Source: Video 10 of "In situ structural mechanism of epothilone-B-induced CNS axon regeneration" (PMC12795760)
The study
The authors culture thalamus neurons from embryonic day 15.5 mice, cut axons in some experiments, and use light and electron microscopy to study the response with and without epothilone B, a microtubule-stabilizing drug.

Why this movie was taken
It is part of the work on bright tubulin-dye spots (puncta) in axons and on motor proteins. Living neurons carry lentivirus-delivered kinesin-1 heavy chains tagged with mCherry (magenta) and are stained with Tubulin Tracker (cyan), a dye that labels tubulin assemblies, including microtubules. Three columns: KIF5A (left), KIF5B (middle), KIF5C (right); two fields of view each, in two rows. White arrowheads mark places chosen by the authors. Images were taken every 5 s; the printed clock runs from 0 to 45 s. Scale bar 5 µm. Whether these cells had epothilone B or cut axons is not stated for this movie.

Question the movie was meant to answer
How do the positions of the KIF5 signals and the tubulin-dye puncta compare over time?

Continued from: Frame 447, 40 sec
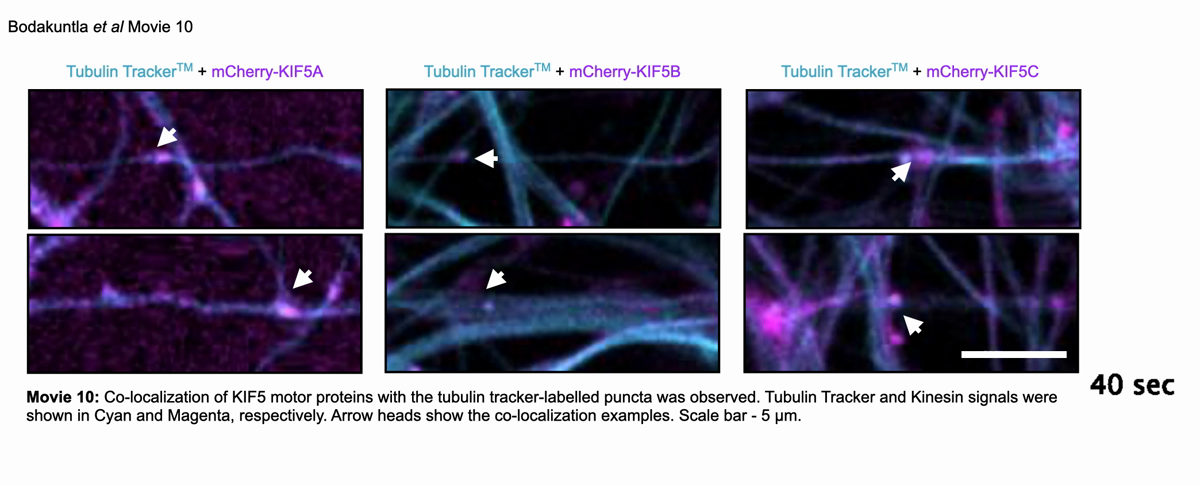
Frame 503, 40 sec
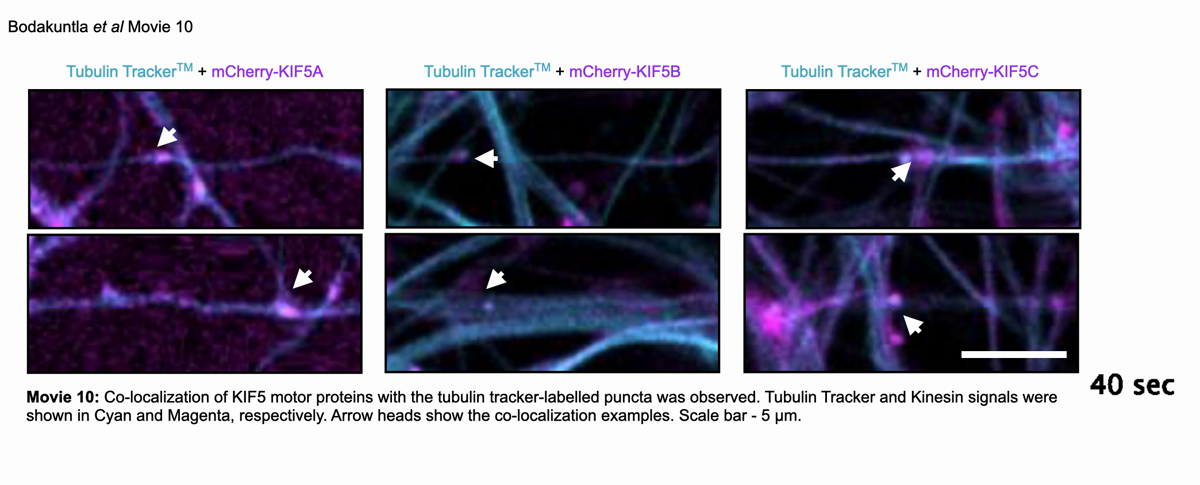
The motors and tubulin-dye puncta show no detectable change, and the clock stays at 40 s. The same exposure is almost certainly still on display, so this adds nothing on whether the KIF5A cargo beside the crossing neurite is truly held or the KIF5B puncta have paused.

The held view supports reading the upper KIF5C focus as two structures. A small compact part with both dye and motor sits on the thin axon, and a broader, mainly motor part lies about 1 µm away, where another neurite carrying KIF5C meets the axon. The apparent switching between one and two parts is therefore weak evidence for motors exchanging. More likely, a tubulin-dye punctum moves to and fro next to a separate KIF5C accumulation, perhaps partly in the other neurite, so only the compact part is a good case of motor and punctum coinciding.

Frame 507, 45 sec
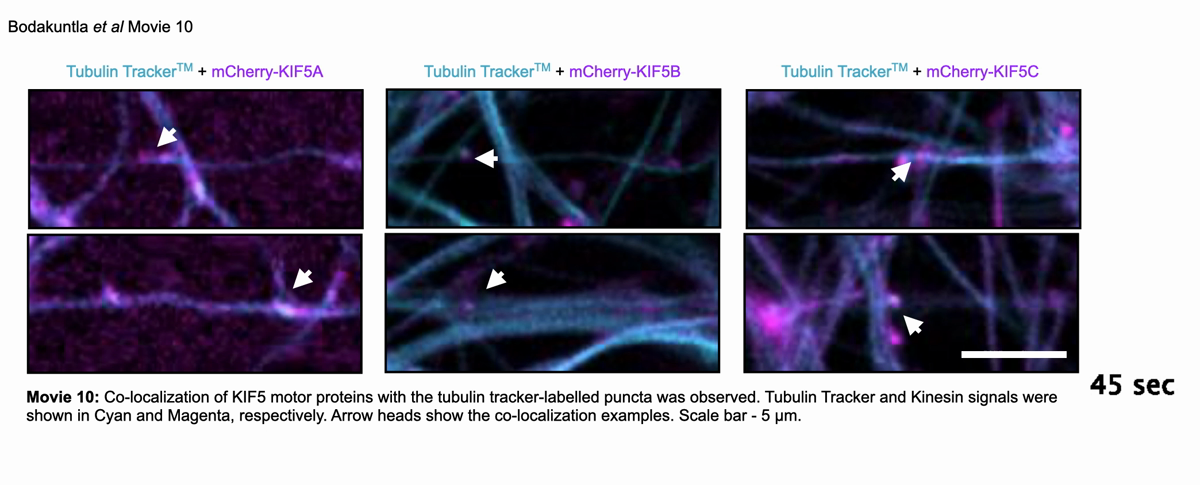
The KIF5A cargo on the thin axon stretches out again instead of passing the crossing neurite. A motor-rich part now lies about 1 µm behind a part carrying both motor and dye, which has edged only about 0.2 µm forward. The trailing motor had therefore probably not merged for good; motor stepping back is another possibility. At the other marked KIF5A site, dye stays compact while motor spreads into a band reaching 0.7 µm or more beyond it along the axon.

On the thick bundle, KIF5B leaves the arrowhead: a motor-rich spot with a little dye lies about 0.9 µm farther on, and a strong dye spot appears another 1.5 µm ahead, at a crossing that was fainter before. Dye may again lead a moving cargo, or a second tubulin punctum may have arrived. The upper KIF5B punctum shifts only about 0.2 µm. The compact KIF5C part becomes more motor-rich as its dye weakens, and the lower marked focus stays put.

By the end, all three KIF5s have coincided with tubulin puncta and, in some pairs, shifted along axons with them, but their overlap varied within seconds. That fits shared or intermittent transport, without showing which motor pulls.

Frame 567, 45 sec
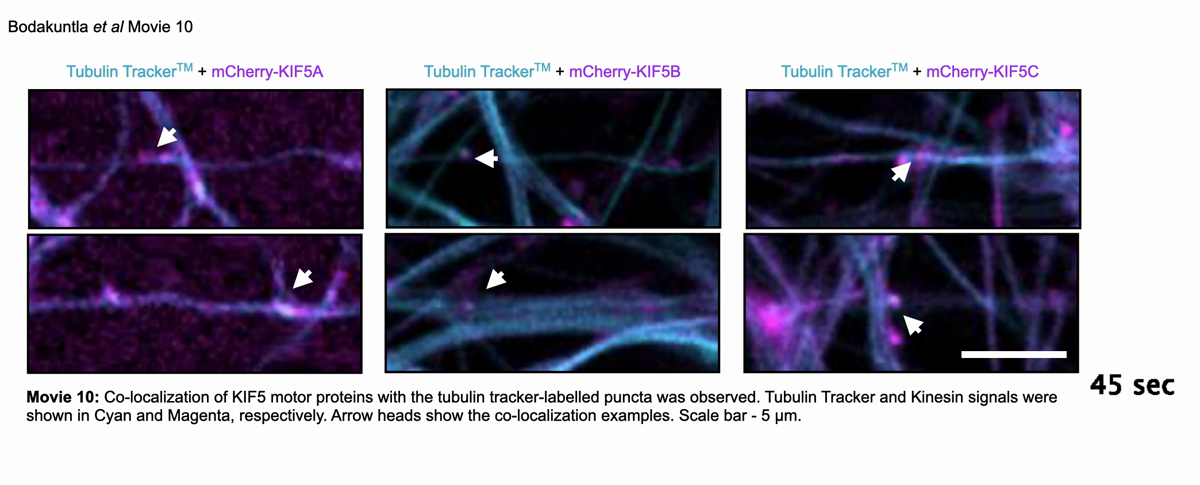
The motors and tubulin-dye puncta show no detectable change: every KIF5A, KIF5B and KIF5C focus keeps its position, shape and motor-to-dye balance, and the clock stays at 45 s. The last exposure is almost certainly still on display, so whether the KIF5A cargo on the thin axon ever passes the crossing neurite remains unanswered.

The held view does limit what can be read from the other marked KIF5A site. The dye-rich spot where the neurite joins the axon still carries plenty of KIF5A, and the motor-rich part extends from it along the axon. Some KIF5A could be staying with the tubulin while another pool leaves or arrives, or a separate motor-laden cargo could simply lie next to it. A single exposure cannot tell these apart.

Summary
Thalamic axons use microtubules as tracks, and kinesin-1 normally carries cargo along them toward plus ends. Here, KIF5-rich spots and tubulin-dye puncta move in short, intermittent and sometimes reversing steps, and often remain in place. There are ten exposures, one every 5 s.

On the thin axon, a KIF5A-rich spot enters view at 10 s and covers about 3.5 µm by 15 s (roughly 0.7 µm/s), with a dye stretch moving alongside. It then slows to about 0.15 µm/s, passes one crossing neurite, reaches a second by 30 s and makes little progress to 45 s. In the other KIF5A field a second cargo, also with dye ahead, moves about 2.3 µm from 15 to 30 s and halts at a crossing. The marked site there loses its dye at 10 s and regains it at 15 s, while some motor remains.

The KIF5B punctum on the thick bundle holds to 15 s, runs about 1.7 µm between 20 and 25 s, slips back slightly, then advances past the arrowhead by 45 s. The upper KIF5B punctum shifts nearly 1 µm by 15 s, then slightly back and forward. The compact part of the upper KIF5C focus shuttles 0.6–0.8 µm with its dye beside a motor-rich patch that stays; the lower marked one stays in place. Axon polarity is unknown, so direction cannot identify the motor.

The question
The movie answers this partly. All three KIF5s coincide with dye puncta at some time: KIF5A at its marked site (0 and 40 s), KIF5B on the thick bundle (0, 30 and 40 s) and KIF5C in both fields (0 and 30 s). Shared movement is seen for KIF5A on the thin axon (10–30 s) and the crossing neurite (15–30 s), KIF5B on the bundle (20–40 s), and, over less than 1 µm, the upper KIF5C focus (20–40 s).

Overlap is not constant: motor and dye lie about 1.2 µm apart for KIF5A at 15 s, 0.7 µm for KIF5B and 0.85 µm for KIF5C at 20 s. Binding, the pulling motor and how common this is remain unanswered, since sites were chosen by the authors.

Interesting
1. Tubulin dye leads motor signal in moving pairs of all three KIF5s (KIF5A at 10–20 s, KIF5B and KIF5C at 20 s), and the motor is found with the dye at the next exposure for KIF5B and KIF5C. The cargo may be elongated; in other work short microtubules are proposed to travel with dynein in a kinesin-dependent way (PMC5703968). Confidence is low, because imaging motor before dye would give the same pattern. Simultaneous two-colour imaging, then electron microscopy of the same punctum, would test this.

2. Two KIF5A cargoes slow and stay at neurite crossings (30–45 s). Crowding, microtubule ends or opposing dynein could hold them there. The halts are fairly clear, their cause is a guess, and one of the cargoes had passed another crossing. Many tracks mapped against crossings and microtubule ends, with acute dynein inhibition, would test it.

3. Motor-to-dye balance differs among foci: a bright KIF5C focus beside the lower marked one has little dye (0–45 s), and another dye-poor KIF5C spot appears at 30 s and fades by 45 s, while dye at the KIF5A site falls and returns with motor still there. KIF5 may serve several cargoes, or exchange on tubulin accumulations. The difference is fairly certain, exchange much less so. Photobleaching recovery with focus control, plus mitochondrial and vesicle markers, could distinguish these.

